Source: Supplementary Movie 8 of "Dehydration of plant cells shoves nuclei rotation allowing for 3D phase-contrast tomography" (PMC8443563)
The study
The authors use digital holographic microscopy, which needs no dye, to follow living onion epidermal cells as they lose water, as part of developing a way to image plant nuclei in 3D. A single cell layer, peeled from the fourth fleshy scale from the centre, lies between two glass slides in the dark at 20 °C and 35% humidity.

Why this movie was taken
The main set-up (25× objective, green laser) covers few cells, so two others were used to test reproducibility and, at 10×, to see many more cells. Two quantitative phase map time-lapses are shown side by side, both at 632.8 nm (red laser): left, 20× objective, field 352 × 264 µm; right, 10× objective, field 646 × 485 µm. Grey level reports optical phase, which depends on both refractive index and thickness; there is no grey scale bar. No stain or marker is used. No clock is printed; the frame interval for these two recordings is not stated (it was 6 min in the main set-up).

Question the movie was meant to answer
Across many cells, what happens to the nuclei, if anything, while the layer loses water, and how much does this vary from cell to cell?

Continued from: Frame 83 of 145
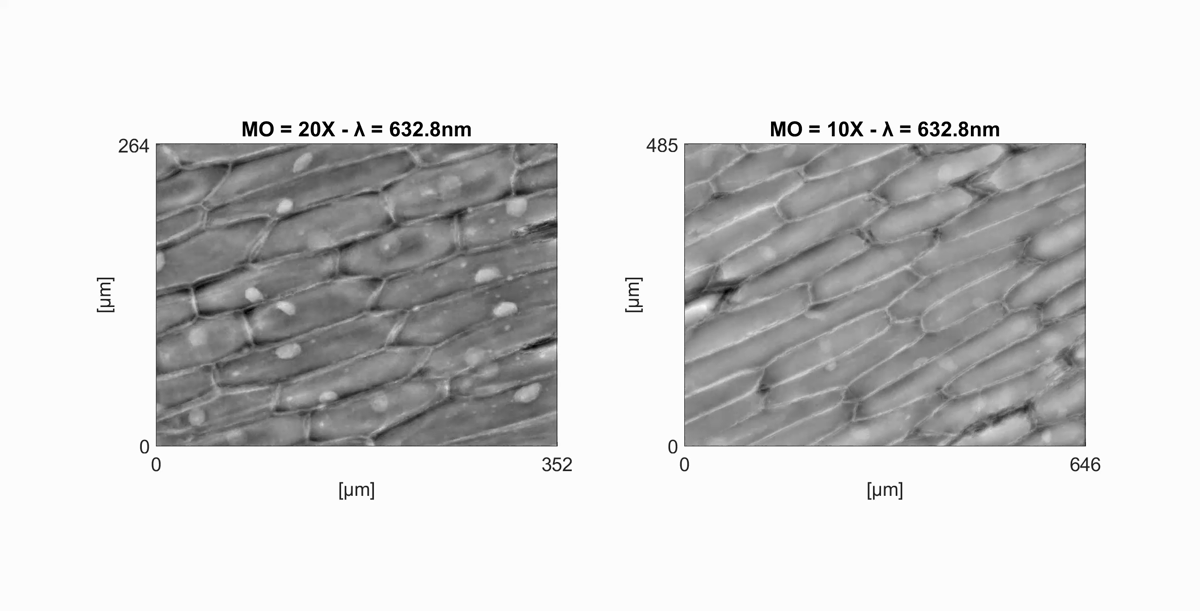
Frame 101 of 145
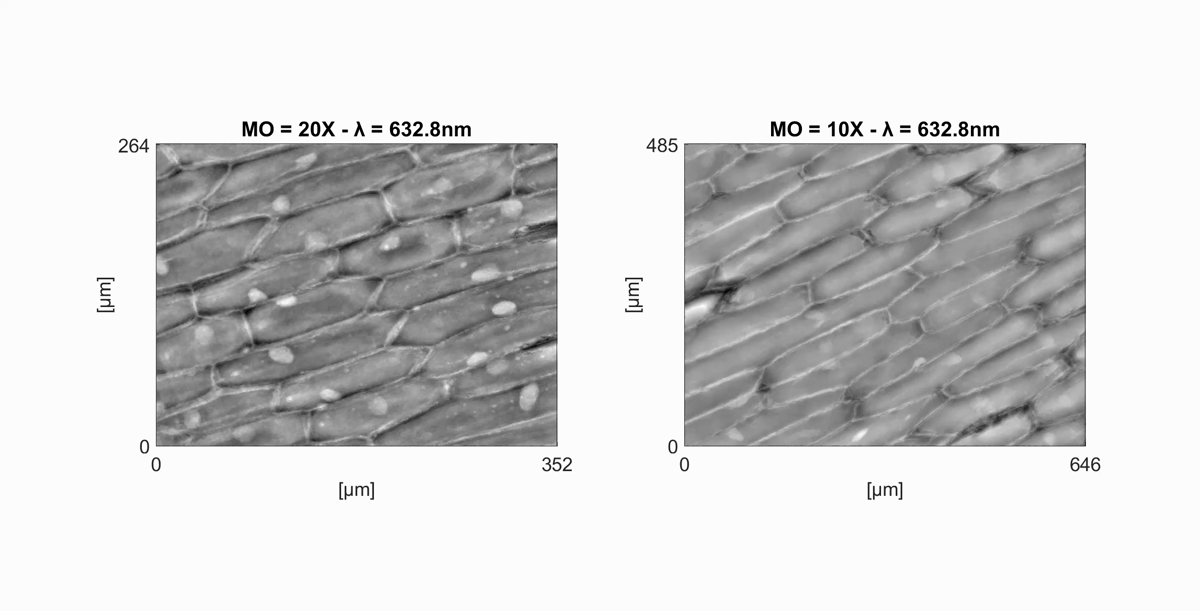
The long-faint nucleus of the mid-layer cell now tips in its turn. It becomes a compact, strong oval by frames 88–91, broadens and weakens somewhat by frame 95, then partly strengthens again by frame 101. That reversal suits a flattened nucleus tipping edge-on and partly back better than steady loss of nuclear water. Its pointed end meets the dense speck, which keeps its place, so the nucleus may pivot about a point held at the cell cortex. The low-phase patch beside it deepens.

At lower right, the upper face-on nucleus likewise shrinks in outline by about half while its phase contrast doubles, making a small, strong oval against the side wall by about frame 92, while the one below remains a faint disc. A large nucleus near the right edge swings about 35° toward lying across its cell. The nucleus left of centre ends its long oblique pose, rotating to lie along the upper side wall by frames 97–101, whereas the compact one at upper left becomes rounder and weaker.

At 10×, a nucleus-like body near the lower edge becomes strong and elongated from about frame 94, while others fade. Walls hold without clear plasmolysis, and the nuclei still do not respond together.

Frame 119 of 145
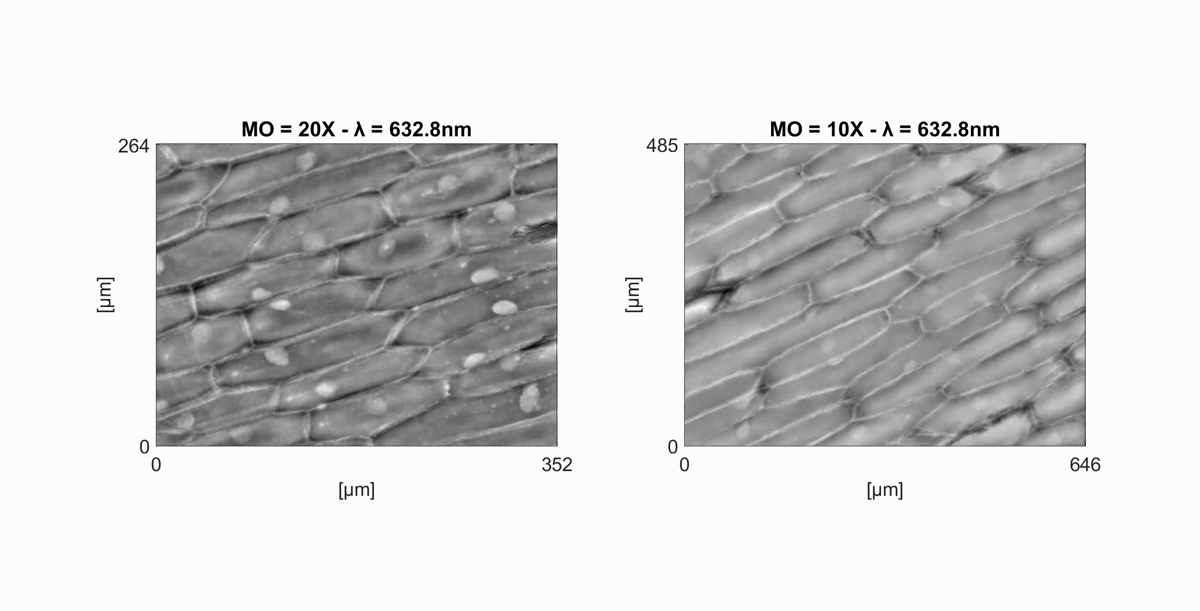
The nuclei keep changing pose one cell at a time, and two now also travel. In the lower layer, a strong nucleus that had lain against its side wall moves off it from about frame 108 and is out in the cell by frame 119, still compact. At lower right, the lower faint disc drifts by about 10 µm along its cell from its position at frame 101, as if carried by cytoplasm. The top nucleus, slim at frame 101, broadens by about frame 107 and is a rounded, weaker oval by frames 110–113, as if tipping toward face-on. In the wide upper-right cell, the streaks over the broad nucleus condense into a compact, stronger body by frame 119, so either that nucleus is partly tilting again or cytoplasm is regathering around it.

The mid-layer nucleus loses strength by frames 103–107, becomes a distinct oval around frames 110–113, then weakens a little, a further reversal that points to movement rather than progressive shrinkage. The low-phase patch beside it persists. The nucleus left of centre holds its strong pose along the side wall, and the two strong ones at right change little.

At 10×, the strong, elongated body near the lower edge becomes rounder and weaker by frame 119, so that pose too was temporary. Walls hold without clear plasmolysis, and no shared nuclear shrinkage appears.

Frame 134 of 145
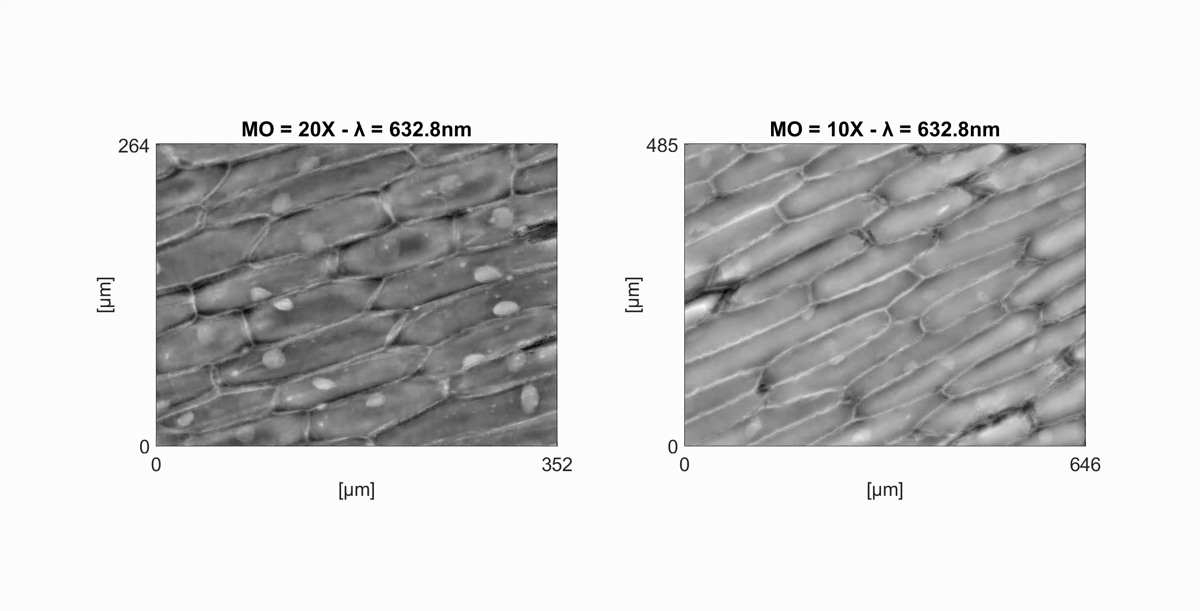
The nuclei are still tipping separately, and the mid-layer one beside the low-phase patch shows the fullest swing. It is a clear oval through frame 124, weak by 127 and from about 129 only a faint, round disc, while the patch and the dense speck remain. A flattened nucleus turning face-on would explain this: the disc's outline stays in place as it loses contrast, so it has probably not been carried away.

Other cells go both ways. In the bottom layer, a long-faint, round nucleus narrows to a compact, stronger oval around frames 124–127. In the cell above it, the strong nucleus that left its wall moves a little farther into the cell and stays compact. At lower right, the drifting disc settles as a clearer, granular body, while the large nucleus near the right edge comes to lie straight across its cell. The top and far upper-right nuclei fade by frame 134, and the stronger body in the wide upper-right cell disperses again. The nucleus left of centre holds its strong pose.

At 10×, the nucleus of an upper cell turns twice: narrow and strong at frame 122, broad by 124–130, then narrow at a different angle by 134. Walls hold without clear plasmolysis, so the nuclei still turn independently, from a cause the frames do not show.

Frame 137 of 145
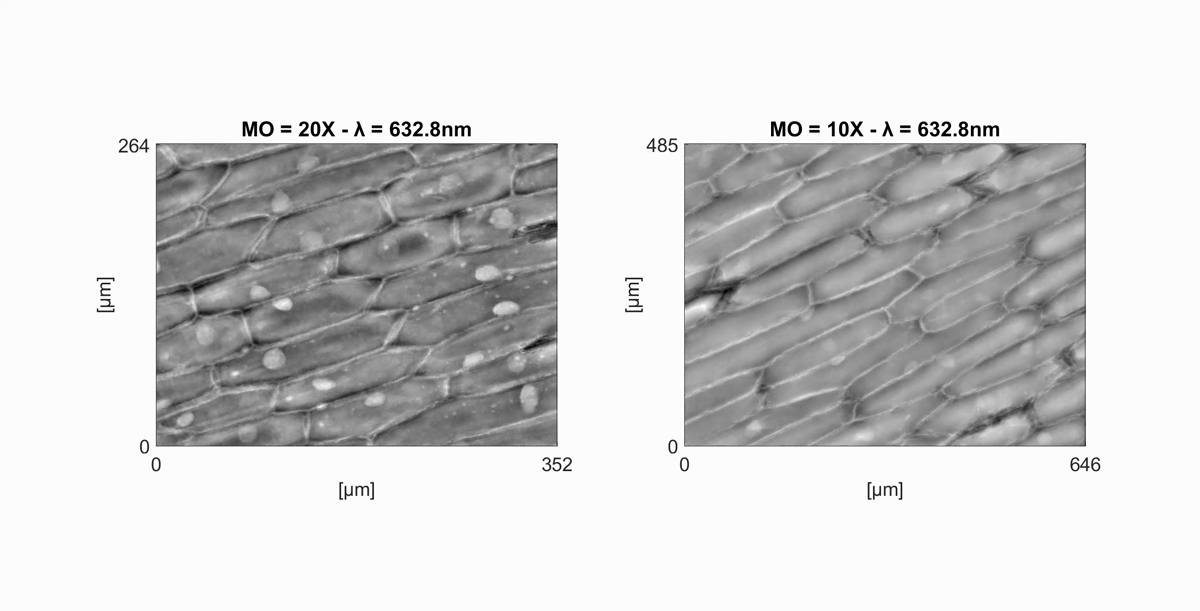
Most nuclei hold their pose over this short interval, and the few changes again differ from cell to cell. The nucleus left of centre stays strong along its side wall. Its neighbour across that wall draws in from a tapered shape to a blunter oval by frames 136–137, as if a local cytoplasmic pull had relaxed. The far upper-right nucleus stays a weak disc with a dense speck at its edge; that speck has kept its place since the start, and the nucleus has moved along its cell to meet it.

The mid-layer nucleus remains a faint, round disc beside its persistent low-phase patch, with the fixed speck near its edge, consistent with a flattened body lying face-on. At 10×, the upper-cell nucleus that had become narrow and strong is fading and broader again by frame 137, so that change was brief. Walls hold without clear plasmolysis, and no shared nuclear shrinkage appears.

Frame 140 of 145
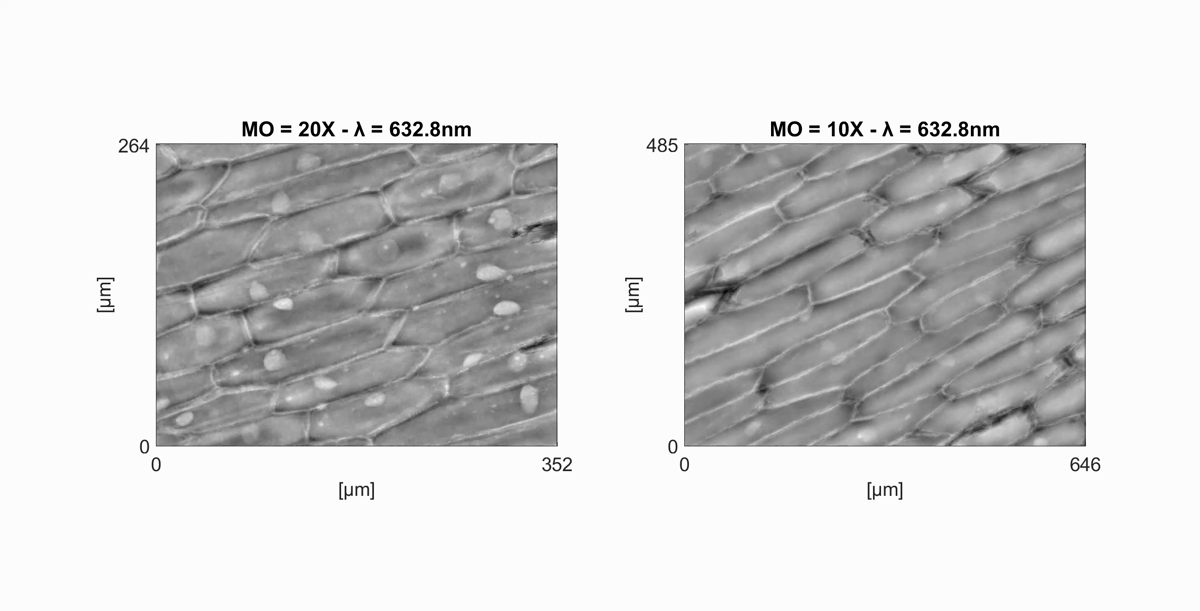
The clearest change is in the neighbour of the nucleus left of centre: its blunt oval rises away from the shared side wall and, by frames 139–140, is broader and weaker. A flattened nucleus tipping toward face-on would look like this, while the nucleus left of centre, just across the wall, holds its strong pose.

The mid-layer nucleus is still in place as a faint, round disc beside the persistent low-phase patch, probably lying face-on. In the wide upper-right cell, the broad nucleus becomes slightly better outlined, with a few streaks of probable cytoplasm still next to it. The upper of the two strong nuclei at right draws out a little toward one end, as if lightly pulled, while the other holds its pose. The 20× layer lightens as a whole, again a likely phase offset. Walls hold without clear plasmolysis, and at 10× there is still no shared nuclear response.

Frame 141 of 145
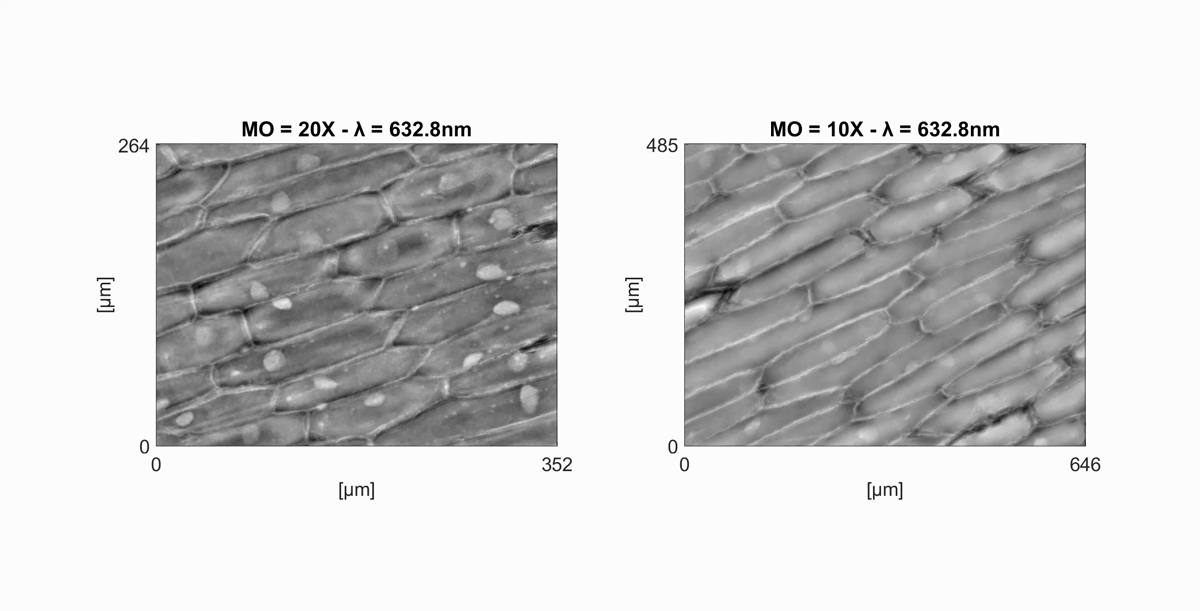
The cells essentially hold their state over this single interval, with most nuclei keeping both place and pose. The mid-layer nucleus remains a faint, round disc with the dense speck near its edge, beside the low-phase patch, as expected of a nucleus lying face-on. The speck has not shifted by more than about a micrometre since the start, although the nucleus beside it has swung edge-on and back. It is therefore more likely a body fixed to the wall or cortex than the nucleolus, which should travel with the nucleus.

The upper of the two strong nuclei at right looks slightly blunter where it had drawn out, perhaps because a light cytoplasmic pull has eased, but the change is small. At 10×, one elongated, nucleus-like body in the lower middle becomes a little clearer while its neighbours stay faint. The 20× layer darkens as a whole, again probably a phase offset. Walls hold without clear plasmolysis, and no shared nuclear shrinkage appears.

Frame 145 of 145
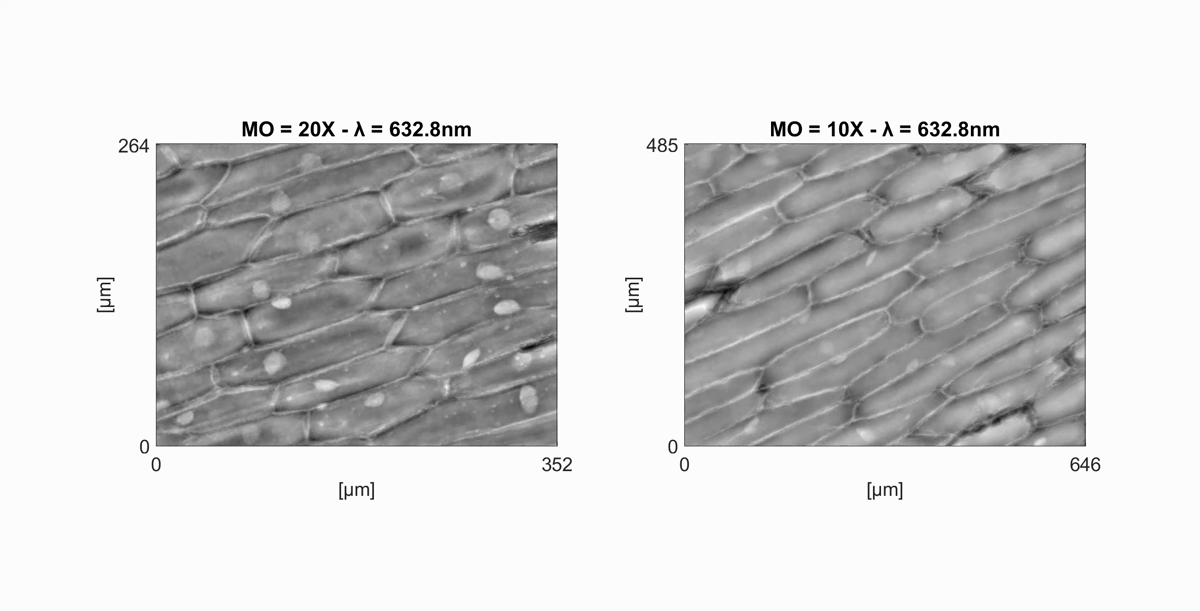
The nuclei are still turning independently as the recording ends. The small, strong nucleus at lower right swings steeper across its cell and slims to a pointed spindle by frames 144–145, as a flattened body would when tipping further edge-on. The far upper-right nucleus has streaks of probable cytoplasm trailing from it to frame 144 and is cleanly round by 145, while the nucleus left of centre and the two strong ones at right hardly change. Its neighbour across the side wall stays broad and weak, and the mid-layer nucleus stays a faint disc. At 10×, a narrow, strong body, probably an edge-on nucleus, emerges beside a wall in an upper-middle cell by frame 144, where only a faint body showed a frame before.

Draining vacuoles could shift cytoplasm and push or turn nuclei at different times in each cell, and falling turgor has been proposed as the cause of such rotation (PMC10239806). Actin-driven streaming may contribute, but without a hydrated control these recordings cannot separate the two. Across both, nuclei turn and shift asynchronously, many of them reversibly, without clear plasmolysis or shared shrinkage.

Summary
Each onion epidermal cell is a walled chamber filled mainly by a vacuole, with the nucleus held in a thin layer of cytoplasm. Losing water should drain the vacuole, and could shift the cytoplasm and nucleus. At frame 1 the 20× cells look well filled and the nuclei range from strong ovals to faint discs. Nuclei shift and change pose independently by frame 19, and reverse by frame 37. The nucleus left of centre alternates between compact, pointed and broad forms until about frame 97, then holds a strong oval along its side wall, some 30 µm from where it began. The mid-layer nucleus is a faint disc at frame 1, a strong oval at 88–101, and a faint disc again from about 129. At lower right, one faint disc becomes a lasting strong oval by 92 and another drifts more than 20 µm along its cell, mostly after frame 92. The two strong nuclei at right change slowly, becoming somewhat broader and weaker. Streaks of cytoplasm come and go, but many small dense specks never move. Walls hold to frame 145 without clear plasmolysis. The best reading is flattened nuclei turning between edge-on and face-on, driven by cytoplasmic movement, vacuole draining, or both. Real durations are unknown because the frame interval is not stated.

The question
Partly answered. Nuclei shift and appear to rotate, with no shared direction, timing or lasting shrinkage. In ten 20× nuclei that could be outlined, projected area varied up to about twofold; in nine of them area and phase contrast moved in opposite directions, and in eight their product varied only about 10%. This fits a body of fixed content being turned, and argues against nuclei losing material. It does not exclude reshaping or water exchange, which could also keep total phase nearly constant. Variation is large: the nucleus left of centre changes repeatedly (frames 19–37, 49–58, 69–76, 97–101), a broad mid-layer one slowly spreads and fades without returning, and the two at right alter little. Opposite changes in neighbours (frames 56–60 and 69–71) show the asynchrony best. The 10× recording shows similar scattered, reversible changes (frames 65–76, 94–119, 122–137), but its nuclei are too faint for a reliable count. Water loss was not measured and no hydrated control is shown, so the movie cannot establish dehydration as the cause, nor does the lack of plasmolysis show that drying is absent: in the study's main recordings, nuclei rotate well before plasmolysis at 10.5–12.9 h.

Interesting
First, the nucleus left of centre turns in episodes separated by pauses, sometimes with pointed ends (frames 49–55, 75–83). This could mean intermittent pulling by cytoplasmic strands. I am confident of the episodes, but not of actin's role. Latrunculin B and labelled actin, in drying and hydrated peels, would test it.

Second, the low-phase patch in the mid-layer cell is present from frame 1 and deepens throughout: its contrast nearly doubles and its area grows from about 340 to 520 µm². It may mark progressive local thinning or dilution, perhaps an uneven sign of water loss. I am sure it develops, but unsure why; a similar zone in the wide upper-right cell stays constant. Confocal stacks of cell thickness, followed by rehydration, would help.

Third, the mid-layer nucleus swings while a dense speck at its edge stays within about a micrometre. That speck is probably not the nucleolus but a fixed body, and the nucleus may pivot about an anchored point; low confidence. A nucleolar marker with a membrane or actin label would show whether anchorage decides which nuclei roll and which stay steady.

